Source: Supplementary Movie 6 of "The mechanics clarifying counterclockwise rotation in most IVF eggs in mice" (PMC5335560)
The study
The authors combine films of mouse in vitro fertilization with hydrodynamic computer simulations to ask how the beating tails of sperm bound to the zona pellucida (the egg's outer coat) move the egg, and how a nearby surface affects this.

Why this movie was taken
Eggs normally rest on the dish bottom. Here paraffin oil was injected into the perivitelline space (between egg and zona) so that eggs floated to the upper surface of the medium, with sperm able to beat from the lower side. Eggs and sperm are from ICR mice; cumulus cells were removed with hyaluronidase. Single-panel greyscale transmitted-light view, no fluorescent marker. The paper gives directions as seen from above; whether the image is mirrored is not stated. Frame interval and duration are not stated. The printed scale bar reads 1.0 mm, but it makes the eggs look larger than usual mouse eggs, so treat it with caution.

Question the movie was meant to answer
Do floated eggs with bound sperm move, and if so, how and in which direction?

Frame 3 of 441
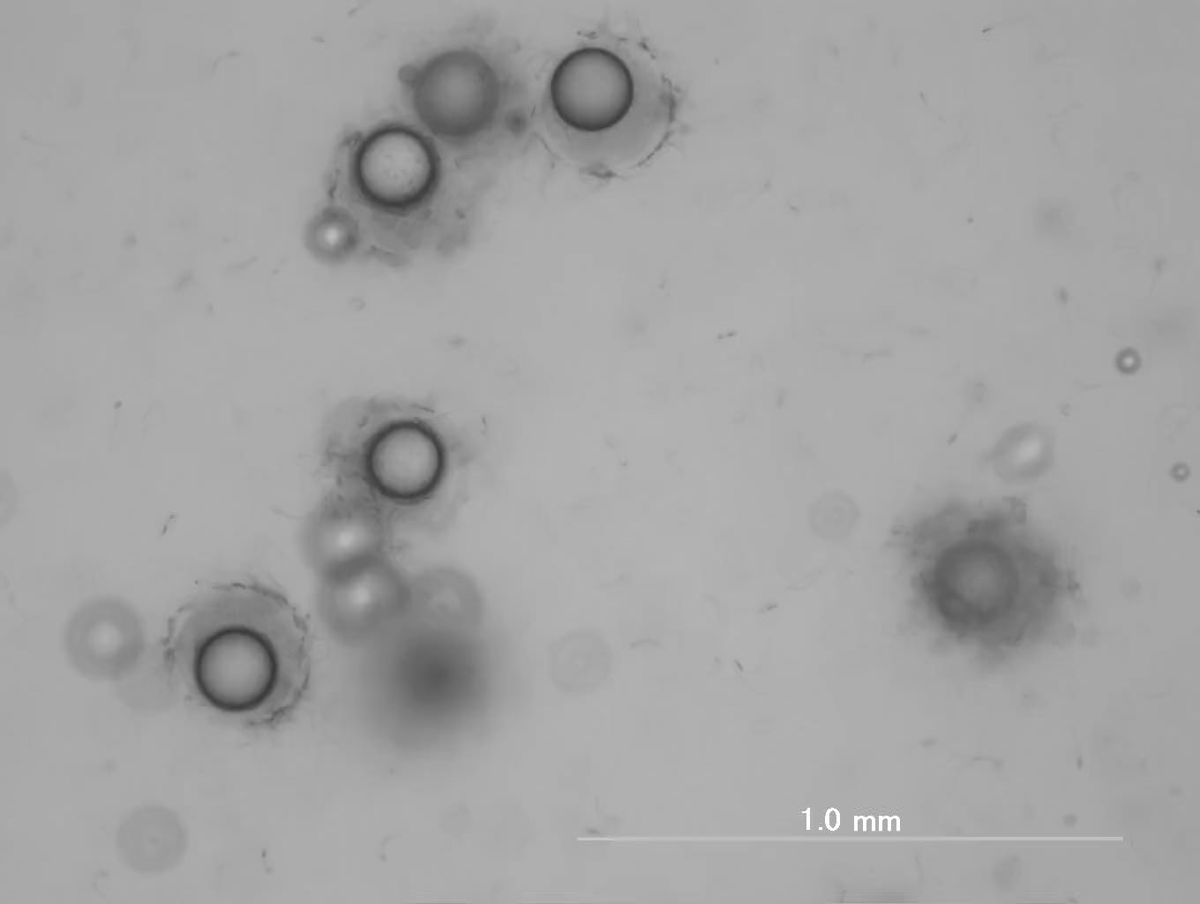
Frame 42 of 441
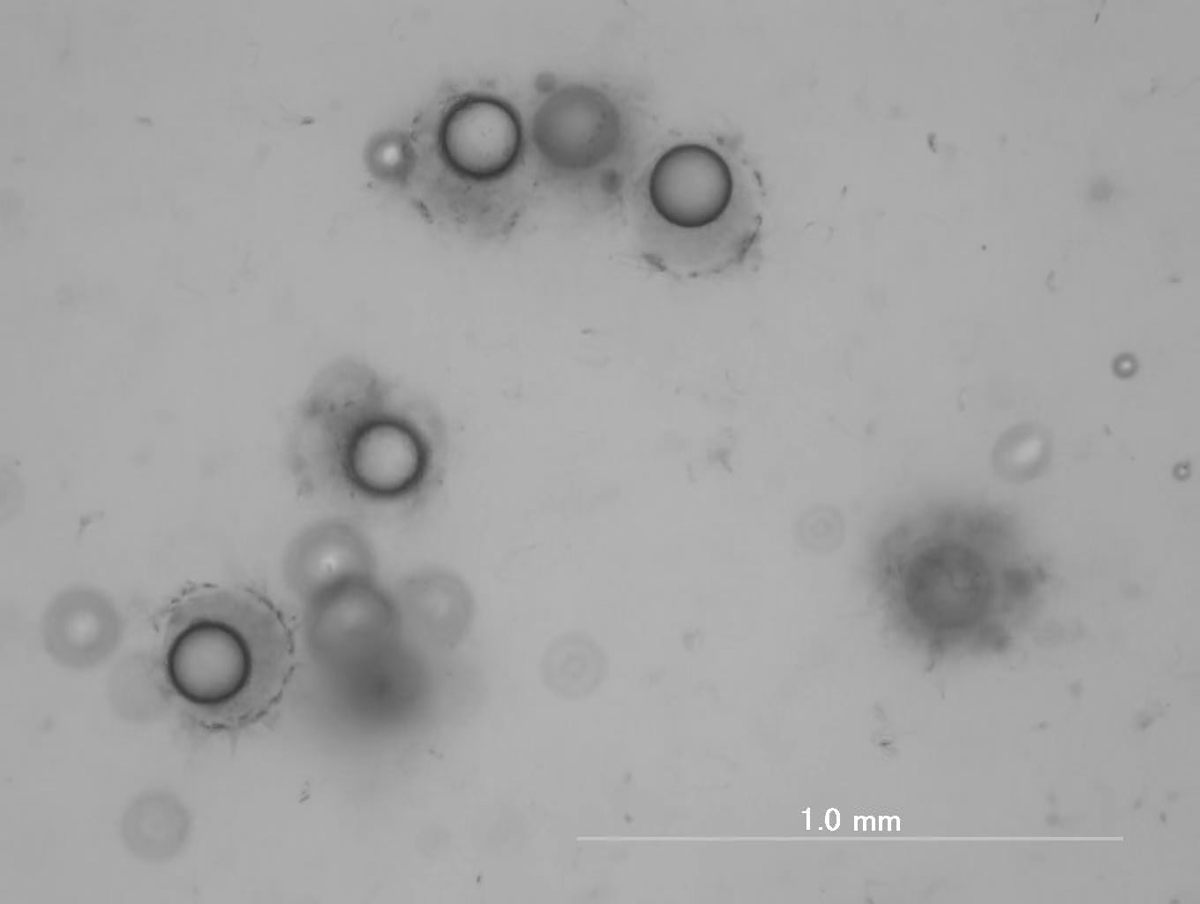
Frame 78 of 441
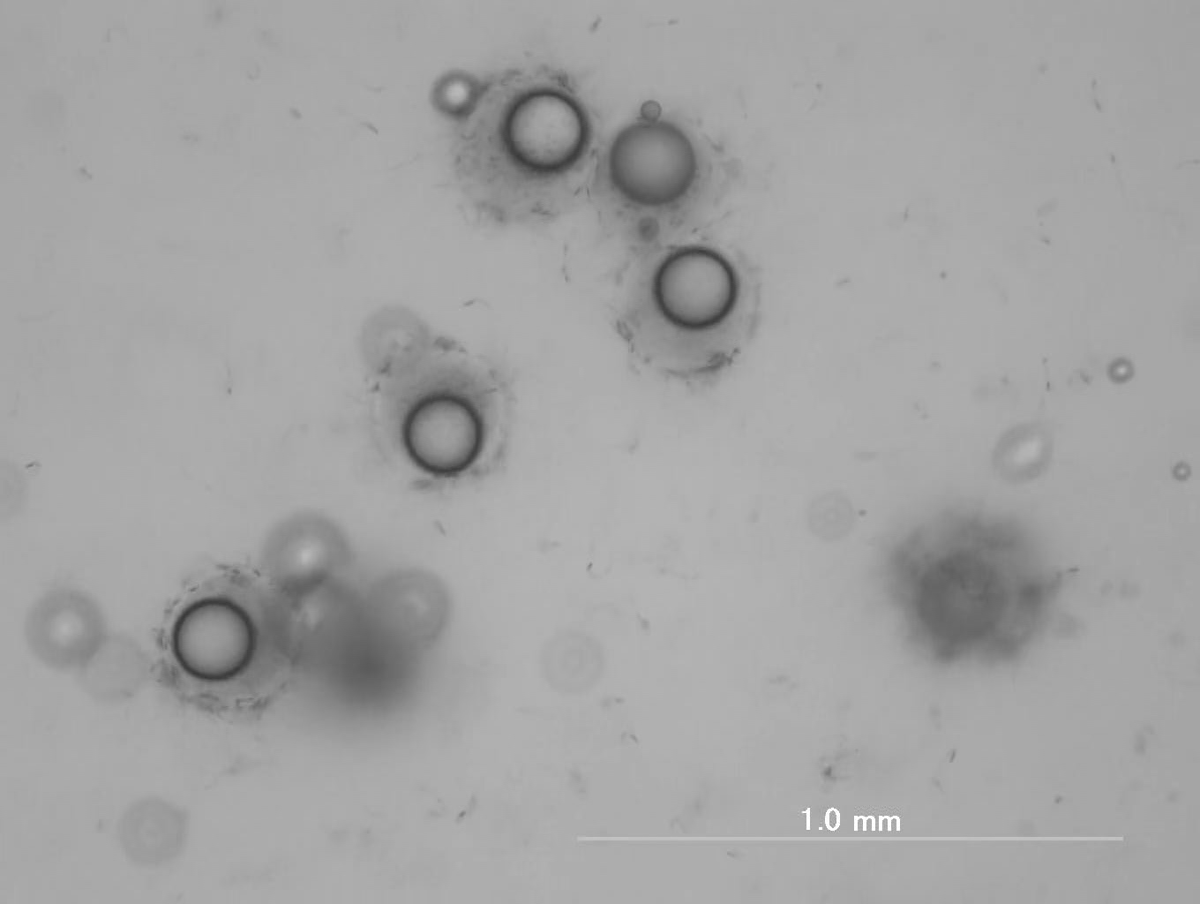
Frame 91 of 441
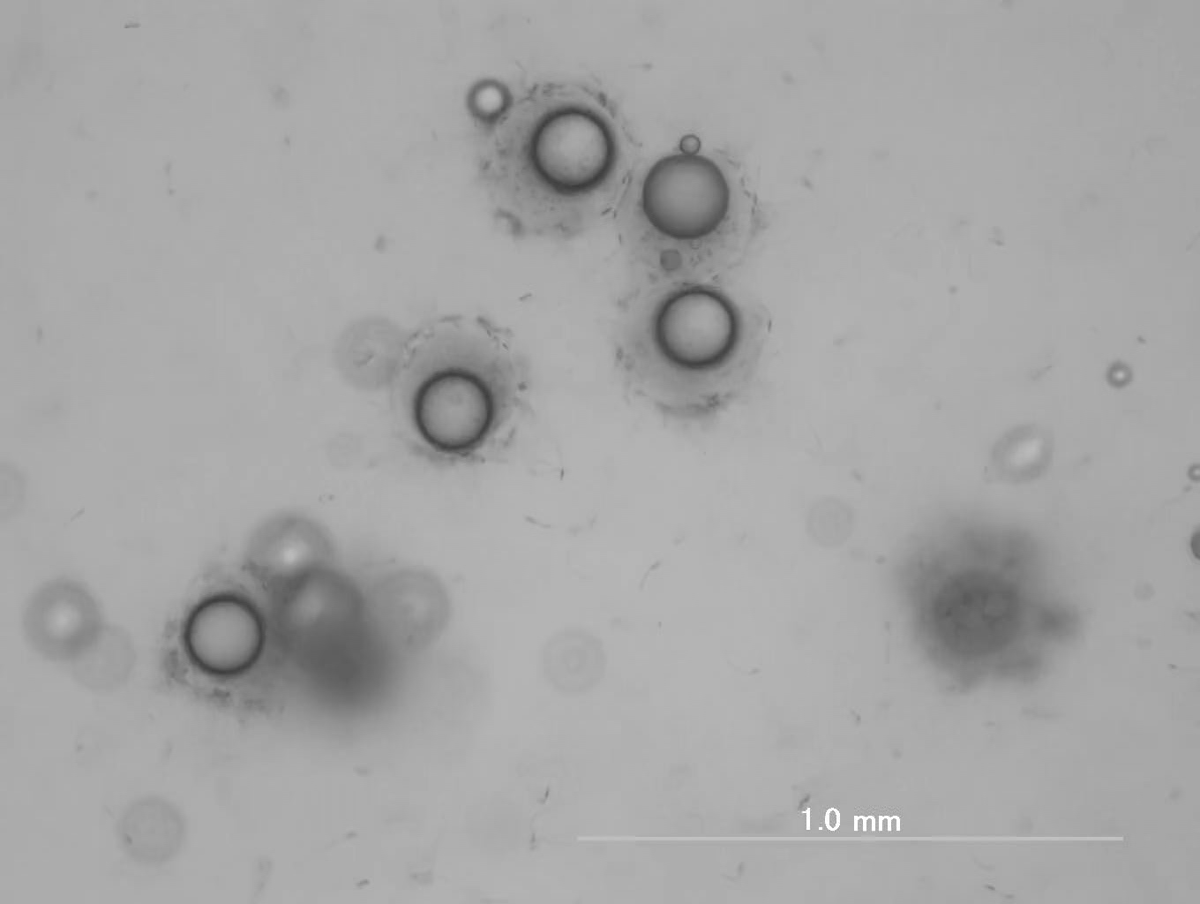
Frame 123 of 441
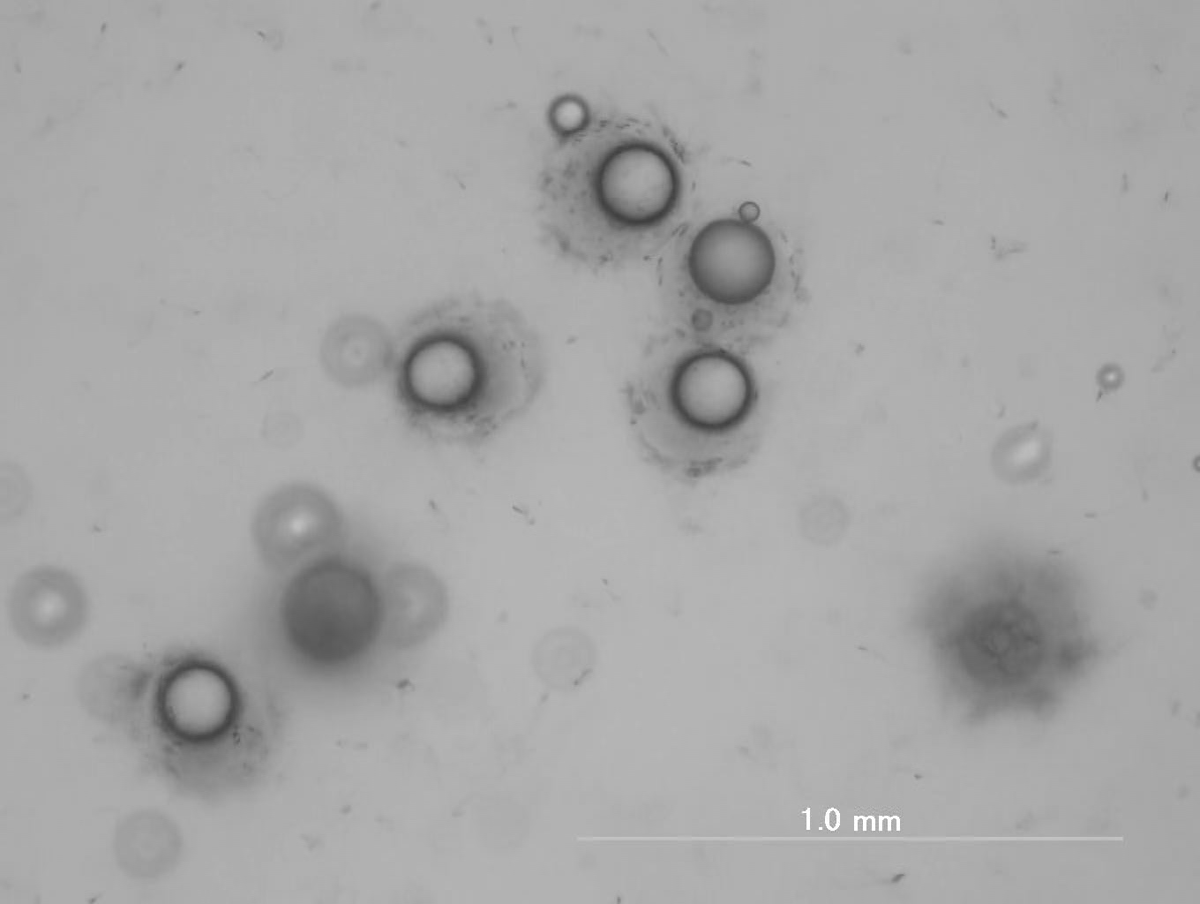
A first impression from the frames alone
The raft's push seems fixed in its own frame, then switches by roughly a right angle during the on-the-spot spin. Seen, from approximate droplet centres on the contact sheets: up to about frame 256 the raft travels roughly along the line from its far egg to its first egg. Heading stays within about 30 degrees of that line while the raft turns by well over half a revolution. It then spins almost in place (about 256-277). Afterwards its heading is roughly 65-115 degrees clockwise of the same axis, with the middle egg trailing, and keeps that relation to the end. Established: without inertia, travel follows the instantaneous net force. Inference: a persistent asymmetry of active tails sets the push and rotates with the raft, making a looped path. The stall may be a change of state, such as tails stopping, starting or being blocked, and not random cancellation. The first egg nears the upper egg at about this time, so contact could be the trigger.

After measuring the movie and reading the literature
Egg raft switches from gliding to pivoting
In one film, three floating mouse eggs stuck together and moved by sperm on their coats first travelled along their own long axis while slowly turning, then stalled once, about when they met another egg, and afterwards mostly swung around one end egg; why they changed is not known.

What this film cannot settle comes first: there is one raft and one switch, so neither its trigger nor its mechanism could be tested.

A mouse egg with sperm on its coat is pushed and turned by their tails. Here three floated eggs are stuck together, and the reader proposed that the push on this raft is fixed in its own frame, then changes direction once.

The observation holds. With repeated frames removed and all three oil drops tracked, the raft is nearly rigid after frame 150 and turns 440 degrees in the film (10). Up to frame 255 its heading stays close to the line from far egg to first egg (mean 8 degrees, all within 45) although that line turns by about 239 degrees (13, 24). At 256-277 the centre hardly moves while turning continues (10). From 300 on, heading averages 85 degrees clockwise of the line (13). A two-state push leaves 23% of squared velocity unexplained, against 55% for one push, with the change at 264-266 (11). None of 1000 surrogates reached the measured step, though the largest came close (13). The states are not flat, and 'right angle' depends on the reference point (10).

Afterwards the centre of rotation lies near the far egg, whose net speed falls from over 2 to about 0.2 px/frame in two of three windows while the first egg keeps swinging (13, 24). So the change looks like gliding to pivoting. A pivot fits this period better than a constant sideways push (14% vs 24% unexplained), but pivot form also fits slightly better before the switch, an exact hinge at the far egg gains little, and that egg shifts in the third window (24). The paper describes friction turning sliding into spinning for single eggs (3). Holding of the far egg is inference; a changed sperm push could do the same.

Contact with the upper egg is a possible trigger. The halos touch near frames 277-294 (12) and the touching eggs briefly move together (17). But slowing starts before clear touch, and a second near-stall near frame 370 happens far from that egg (10). The new state outlasts contact by about 140 frames, so the neighbour's push alone is not enough (10, 11). Shared flow fits poorly, although the lower-left egg's motion correlates moderately with the raft's (11). No visible tails switched on or off, but the underside is hidden (13, 17).

The paper reports only clockwise rotation, labelling the linked eggs -0.5 each (6). No other movie opened offers a comparable raft (25, 26, 35, 36). Body-fixed drive with abrupt interruptions is known for beads carrying bacteria (31). What remains new is a single example in linked eggs, with a pivot near one end.

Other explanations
1. A different set of tails active (reader's idea), about 35%. For: the paper's model allows sperm exchange and hindered tails. Against: in raft-frame motion-energy maps no 45-degree sector around any egg goes dark or lights up across frames 150-430; most changes are modest and the largest (C, about +70%) builds gradually or mixes with focus. Rim patterns look similar before and after. Underside tails cannot be seen, so this is a weak negative.
2. U's push alone, about 10%. For: coincides in time; adding a U-repulsion term to the full two-state model improves the fit slightly (0.221 to 0.205; cross-validated 0.284 to 0.268). Against: the new heading lasts about 140 frames beyond contact; repulsion does not rescue a one-state model (0.46 vs 0.23).
3. Shared flow or meniscus trap, about 7%. For: raft velocity correlates with egg L (0.36 x, 0.50 y), and L also turns from left to right at about this time. Against: correlation with U is 0.13/-0.10; the right-hand ring moves only a few px and the bead under about 40 px; trap stiffness fits near zero; a lab-frame step leaves 0.64. Lower-left rings were not usable as clean tracers.
4. Continuous random wandering that looks like a step, about 12%. Surrogates argue against it, but narrowly and for one event.
5. Artefact (repeated frames, sliding drops, single eggs spinning), about 3%. Repeats removed; A's outer droplet stays at 155-166 deg to the raft axis in 13 of 16 sampled frames; frame 60 gave 143 deg and frames 250 and 265 were false hits.

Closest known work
Nearest: PMC5604384 (opened, passages). Microbeads driven by several attached bacteria follow helical segments from near-constant, non-collinear force and torque, with abrupt interruptions attributed to changed force and torque. Same: body-fixed drive and sudden changes of it. Differs: bacteria, free 3D beads, no raft, neighbour contact or end-egg pivot in the passages read. What is left as new: one example in linked, sperm-driven eggs, and the later pivot near an end egg.
PMC7616083 (opened, passages): choanoflagellate colonies; summed, uncorrelated flagella give stochastic helical swimming. Same summation idea; different organism, no two-state drive in the passages read.
PMC5711812 (opened, passages): rigid self-propelled bead chains as rotators/circular swimmers; synthetic, no switch found in the passages read.
PMC10004597 (opened, passages): flagellum-driven beads on curved paths, forces in the body-fixed frame; one flagellum per bead.
PMC5335560 (source, opened): sliding versus friction-pinned spinning of single eggs.
Searches found no account of linked sperm-driven eggs moving as one body; coverage is limited to openly licensed titles and abstracts.

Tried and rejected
A first tracker lost A, B and C (the 12-frame freeze is a likely cause) and was replaced by keyframe-guided circle fits (8). Constant lab drift, an isotropic or stretched trap, U repulsion and a lab-frame step were fitted; none alone matched the two-state body-frame model (11). Two lower-left rings could not be treated as clean tracers (9, 11). Tail-activity mapping gave no on/off sector but mixes in focus changes (13). Outer-droplet detection failed at frames 250 and 265 (17). A perfect hinge at A was rejected: 0.21 unexplained against 0.14 for a free pivot nearby (24). Not done: surrogate test at other smoothing widths or reference points; a direct measure of the gap between the zona edges of C and U (drop distance and inspection only); tracking of the orientation of single eggs U and L as comparison cases.

